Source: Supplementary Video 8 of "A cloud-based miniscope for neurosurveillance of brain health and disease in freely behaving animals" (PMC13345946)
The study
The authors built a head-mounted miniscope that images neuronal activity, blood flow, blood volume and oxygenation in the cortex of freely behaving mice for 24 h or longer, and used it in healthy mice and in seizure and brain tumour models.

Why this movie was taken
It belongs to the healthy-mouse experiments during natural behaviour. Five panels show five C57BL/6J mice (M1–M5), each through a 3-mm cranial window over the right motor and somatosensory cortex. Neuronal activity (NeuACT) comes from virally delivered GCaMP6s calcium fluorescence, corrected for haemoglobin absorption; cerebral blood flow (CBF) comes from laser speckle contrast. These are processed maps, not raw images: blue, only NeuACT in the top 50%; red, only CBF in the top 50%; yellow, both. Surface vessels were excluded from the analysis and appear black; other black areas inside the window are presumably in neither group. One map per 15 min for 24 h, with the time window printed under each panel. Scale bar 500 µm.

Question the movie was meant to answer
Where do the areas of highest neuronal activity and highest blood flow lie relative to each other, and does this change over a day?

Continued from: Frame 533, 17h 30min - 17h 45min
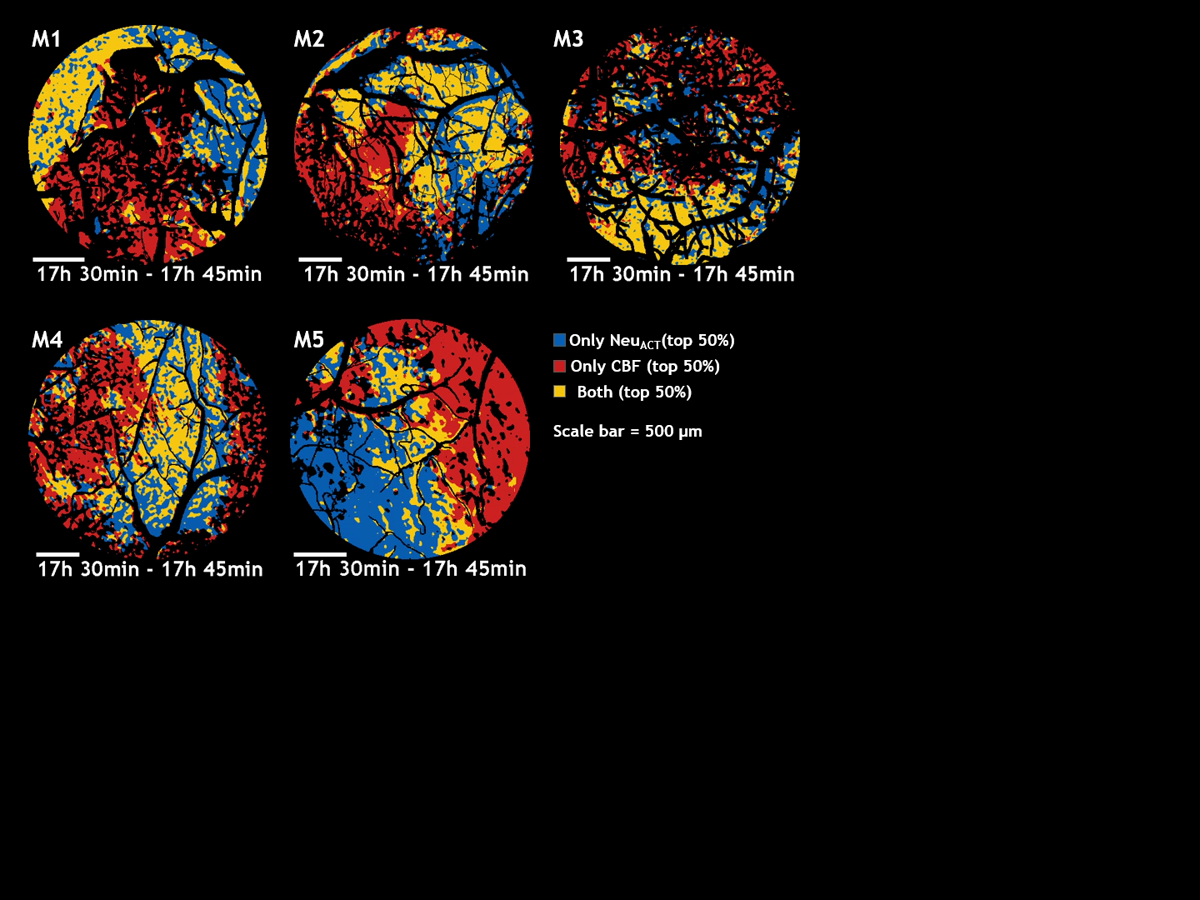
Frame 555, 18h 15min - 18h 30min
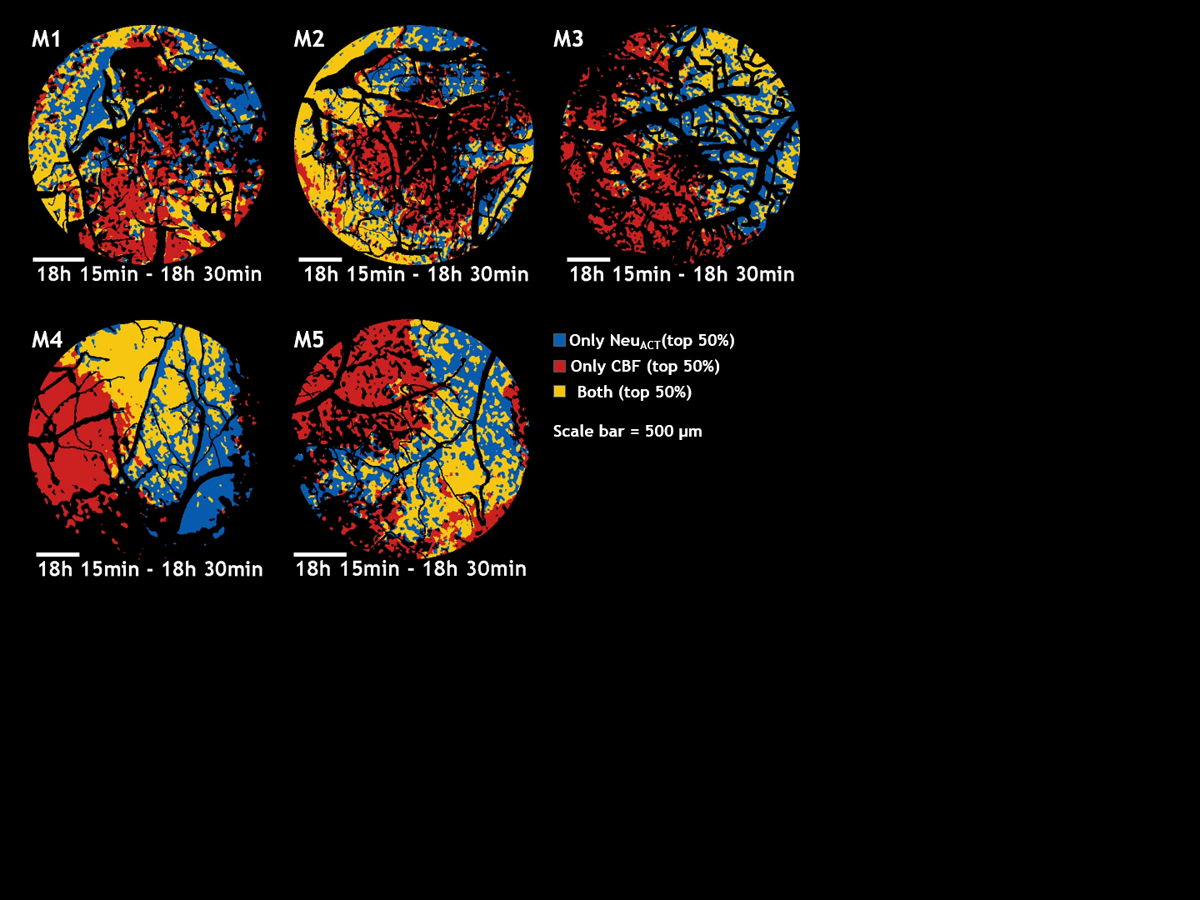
M5's most active neurons move progressively around the cortex, undoing the opposed layout of the last note. Activity first spreads from the lower inner tissue through the middle and into the upper outer flank, then forms a shared upper and central territory above flow-only tissue, and finally settles in the outer half, part of which was flow-only before. The upper inner tissue goes from flow-only to neither half and back within two steps, mostly without gaining top-ranked activity. Fixed vascular supply cannot explain that; separate control of vascular tone could, as could uneven illumination.

M2's regained shared core becomes nearly solid, then breaks up until activity and flow share the rim around a largely flow-only core. The recording of the same mouse scores it as running or intermediate in the first of these windows and mainly minimally mobile in the next two, so the core again fades as movement stops. M3's activity crosses to one flank, merges with flow and stays, while M4 holds three sharp sectors for three windows. M1's active rim persists but loosens. Sustained behaviour or arousal may hold these layouts too, but is not shown.

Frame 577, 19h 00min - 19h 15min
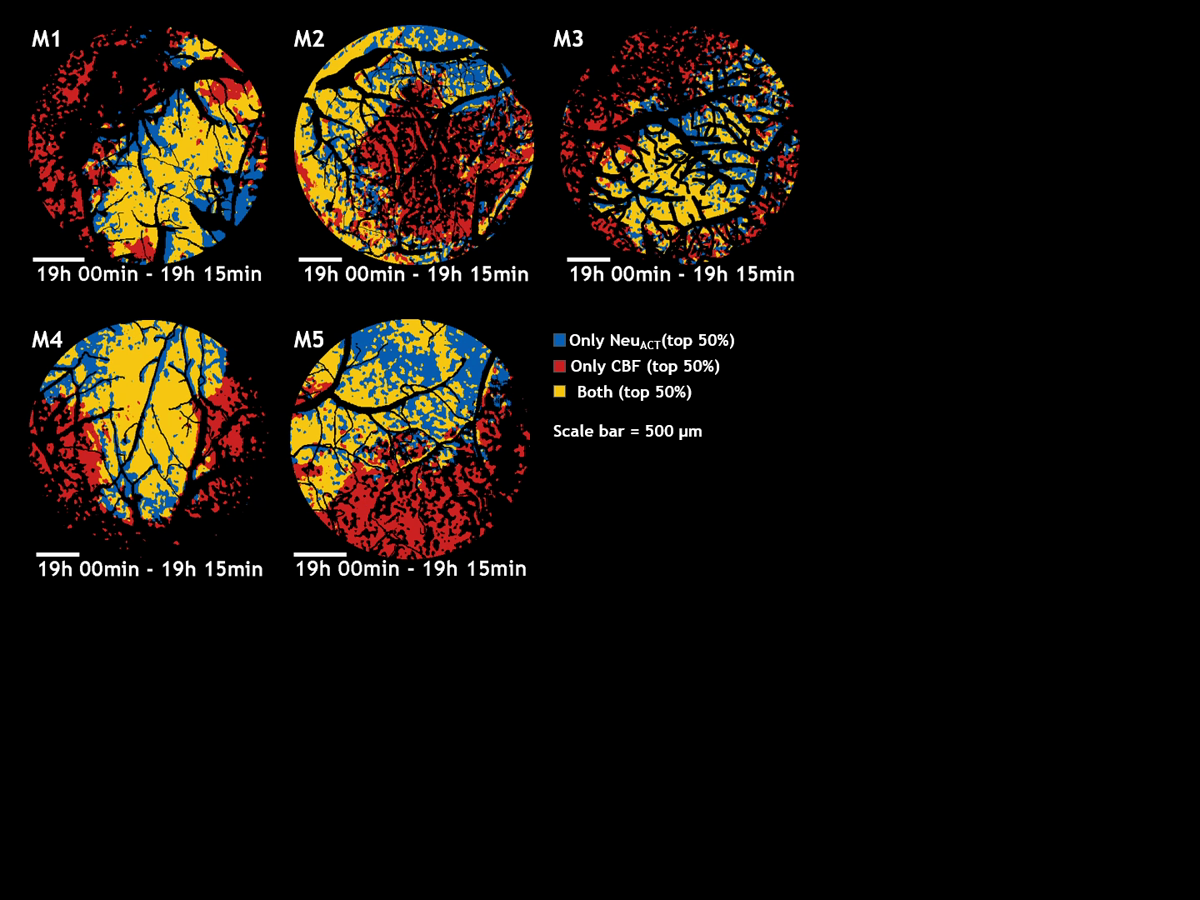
Firing and flow gather into compact shared territories in M1, M3 and M4, while M5's firing swaps halves over tissue that mostly stays well perfused. M1's active rim lasts one more window, breaks into a mixture, then gives way to a nearly solid central and lower territory, repeating its rim-centre switch. M3's activity moves to the inner and lower tissue, scatters, then condenses with flow in the lower centre. M4 converges more gradually, as activity leaves the outer flank and its shared territory becomes central between two flow-only flanks.

M5 keeps its outer active territory for two windows, then activity jumps to the upper half in one step. The lower tissue goes from shared to flow-only, and much of the flow-only upper tissue becomes shared, but some becomes activity-only, so perfusion is not simply fixed. M2's active rim persists, mainly losing its outer side to flow-only tissue, and the recording of the same mouse scores it as almost wholly minimally mobile, consistent with a resting layout.

Arousal or behaviour probably redirects firing in the others too, with vessels partly following, but their behaviour is not shown.

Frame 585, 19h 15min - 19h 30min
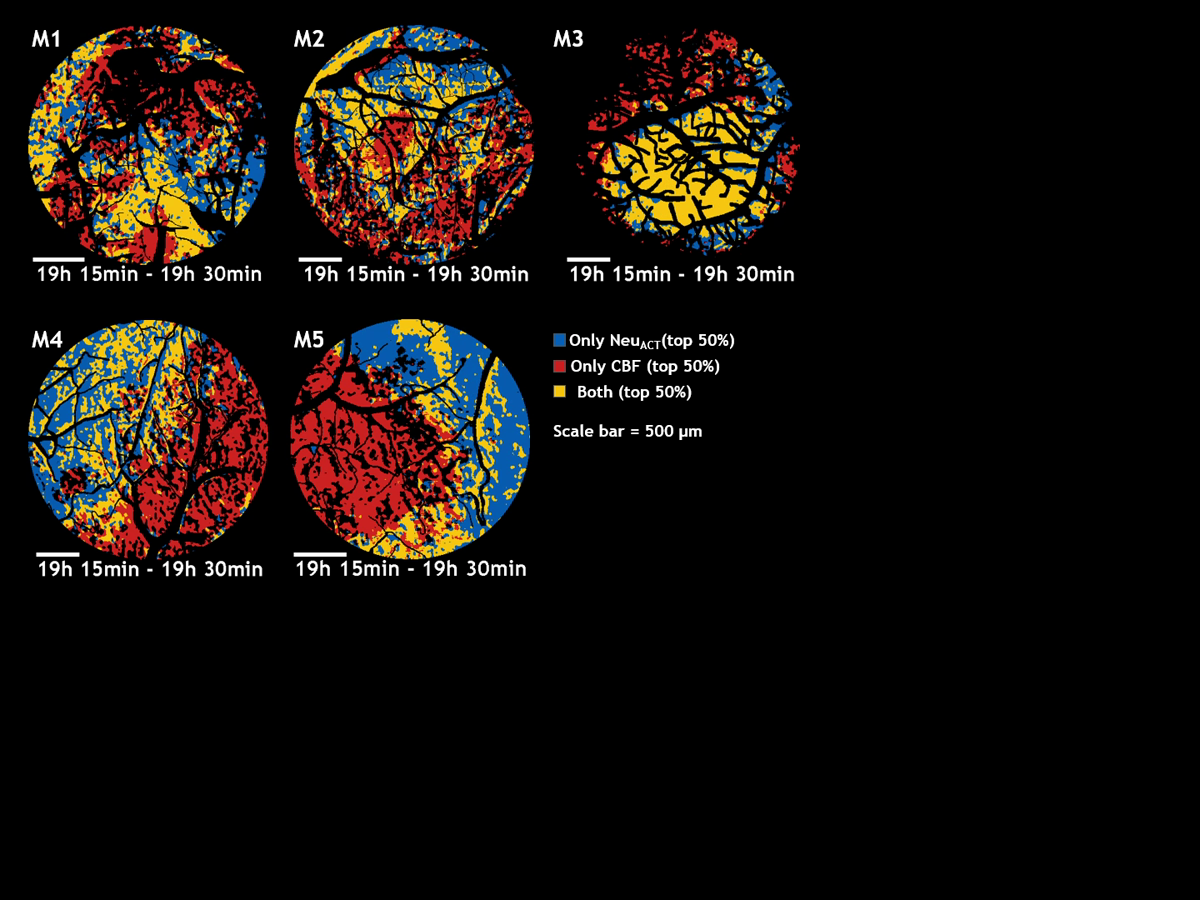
Firing and flow separate within one step in M1 and M4, so the convergence just described was brief there; only M3 strengthens it, its lower shared territory becoming almost solid. M4's most active neurons now occupy one half of the window, many without top-ranked flow, including flank tissue that was flow-only or in neither half. Part of its former shared centre keeps high flow but loses activity, and the opposite half is flow-only. M5 separates too: its shared tissue in the middle of the inner half becomes mostly flow-only, the top stays active but loses much of its top-ranked flow, activity without top-ranked flow fills the outer flank, and activity joins high flow along the bottom.

Vascular supply probably sustains perfusion where firing rank falls, while arousal or behaviour moves firing faster than flow follows. M1's territory breaks into a mixture with activity returning to one flank, and M2's flow-only core regains some shared activity although the recording of the same mouse scores it as mostly minimally mobile. Simultaneous change in all five mice could reflect a shared disturbance, but their layouts differ. M4's and M5's broad opposing halves would also fit uneven illumination.

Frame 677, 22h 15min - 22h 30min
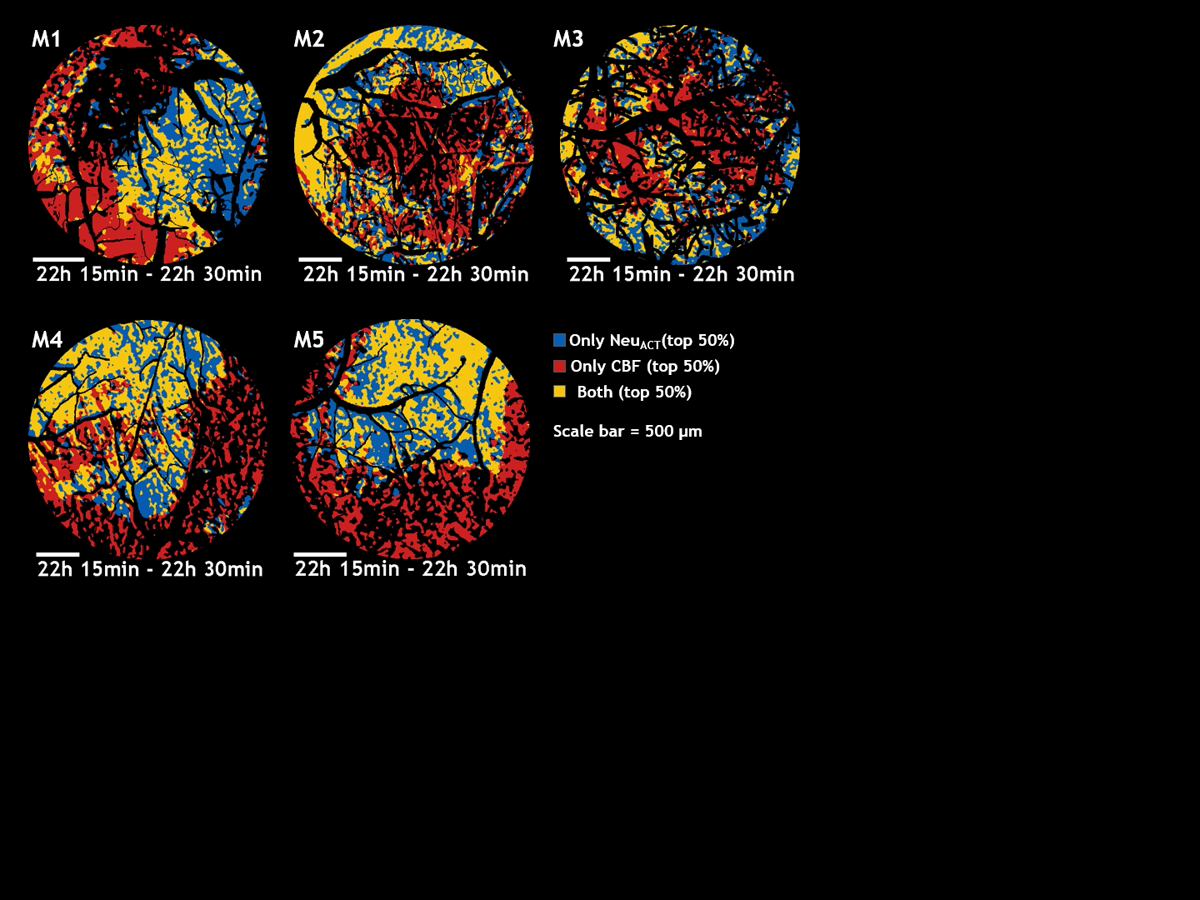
Activity and flow alternate between familiar layouts in M2 and M3, while M5 settles into one it largely keeps. M2's firing joins high flow on one flank beside flow-only tissue, moves to a rim around a flow-only core, returns almost unchanged with stronger overlap, then ends as a rim again. The recording of the same mouse scores it as intermediate or running mainly in the two shared periods, and minimally mobile during most of the rim maps. M3's compact shared territory scatters, re-forms, becomes nearly solid and finally breaks up around central flow-only tissue. M4's activity moves between one flank and the centre, narrows, then shares the upper tissue with high flow.

M5's separation was brief: by 20h activity dominates the upper tissue over a flow-only lower half, increasingly with top-ranked flow by the end, apart from a short outer and lower shift near 22h. M1's upper flank is shared from 19h 30min to 21h, except at 20h when activity and flow gather in one compact central and lower territory. That territory returns at 21h; the flank then becomes mostly flow-only as activity gathers opposite.

Sustained movement probably holds M2's core, while the rim is its resting layout. This makes recurring circuit states more credible in M2; in the other mice behaviour is not shown.

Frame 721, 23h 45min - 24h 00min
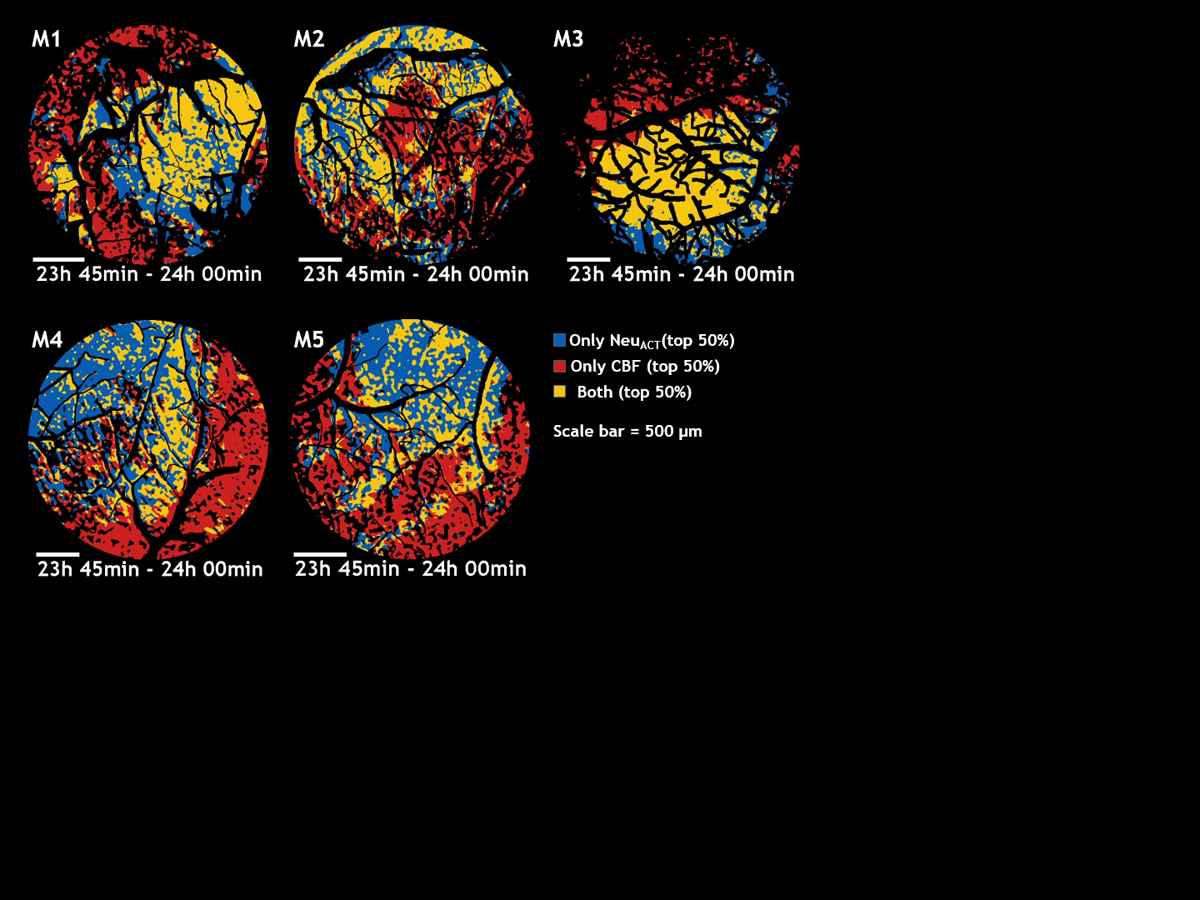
Activity and flow converge in M1 and M3 as the day ends, but part in M5. M1's active territory holds while high flow increasingly joins it, becoming largely shared. M3's neurons and flow first take opposite flanks, gather below, scatter for one window, then form a nearly solid shared territory facing flow-only tissue.

M5 shows flow moving under steadier firing: its upper half stays highly active but loses much of its top-ranked flow, with a partial rebound around 23h 15min, so the overlap I described was brief. This reverses its usual behaviour, in which firing moves over steadier flow. M4's inner flank drops to flow-only, then regains activity mostly without top-ranked flow. M2 keeps its active rim, with activity slowly entering its flow-only core, and the recording of the same mouse scores it as minimally mobile apart from one brief intermediate bout.

Over 24 h, sustained firing and perfusion overlap only partly and changeably, with no shared daily pattern evident. Arousal, neurovascular coupling and vascular supply probably all contribute; only M2's layout can be tied to recorded behaviour.

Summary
Cortical neurons, astrocytes and vessels work as one unit: from other work, firing neurons relax nearby arterioles and capillary pericytes, while arousal-linked neuromodulators act on both neurons and vessels. At 00h 00min, each mouse's most active neurons form a broad territory only partly shared with high flow. These territories then reorganise, often within one 15-min step, but can persist for an hour or more. M2 alternates between a shared core, as at 08h 15min and 13h 30min, and finely mixed or rim layouts, as at 23h 45min. The paper's recording of the same mouse (Supplementary Video 7) shows that the core accompanies running or intermediate activity, and the other layouts mostly minimal mobility. M1 switches between central activity and an active rim, the latter clear at 13h 30min. M4's activity moves between centre and flanks. M5's activity and flow hold largely opposite territories at 17h 30min, while M3's merge into a compact territory by 23h 45min. Behaviour and arousal probably redirect firing in these mice too, over vascular supply that is only partly fixed, but their behaviour was not shown. The same vessels are excluded throughout, so they give no sign of focus changes; uneven illumination could still produce some layouts.

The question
The areas of highest activity and highest flow overlap only partly, and both their positions and their overlap change over the day. On average about 60% of the highly active tissue also ranks high for flow in M1–M3, but only 53% in M4 and 51% in M5, where about half would coincide by chance. Overlap ranges from extensive (72% in M2 at 08h 15min, 75% in M3 at 23h 45min) to slight (29% in M5 at 17h 30min). Flow-only tissue commonly lies beside or within the active territory, as in M1 at 13h 30min. I saw no shared daily trend, and overlap does not rise and fall together across the mice. The movie answers the spatial question clearly for these rank maps, but the biological question only partly: fixed cut-offs hide absolute levels, 15-min averages hide fast coupling, no light cycle is shown, and one day cannot establish a circadian rhythm.

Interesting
First, M2's layout follows its behaviour: nearly every window with sustained movement shows the core, and most minimally mobile windows do not. From other work, locomotion raises neuronal calcium in somatosensory cortex (PMC10278990) and dilates arterioles selectively in its limb area (PMC7556878). The core may therefore be movement-responsive cortex that drops in rank at rest. I am fairly confident of the link, less of the cause, since arousal changes with movement. Raw images of the same mouse stay similarly sharp, which makes focus an unlikely cause. Behaviour scores for M1 and M3–M5, with limb-area mapping, would show whether their reversals have the same origin.

Second, activity can enter or leave tissue that keeps high flow, notably in M5 near 09h 30min and 16h. Activity layouts reverse between consecutive windows more often than flow layouts, most clearly in M5 (12 steps against none). Vascular supply may sustain perfusion when firing rank falls. I am fairly confident of the pattern, less of its cause, since M5's flow moves under steadier firing after 22h 15min. Capillary-density mapping and absolute, continuous NeuACT and CBF could separate these explanations.

Third, much of M5's lower inner cortex goes from flow-only to activity-only by 17h 30min, opposite to simple coupling. Vessel tone may be controlled separately, or flow may have risen more elsewhere. Confidence is low, because an optical gradient fits. Arteriole-diameter imaging during noradrenergic manipulation, with illumination controls, would help decide.

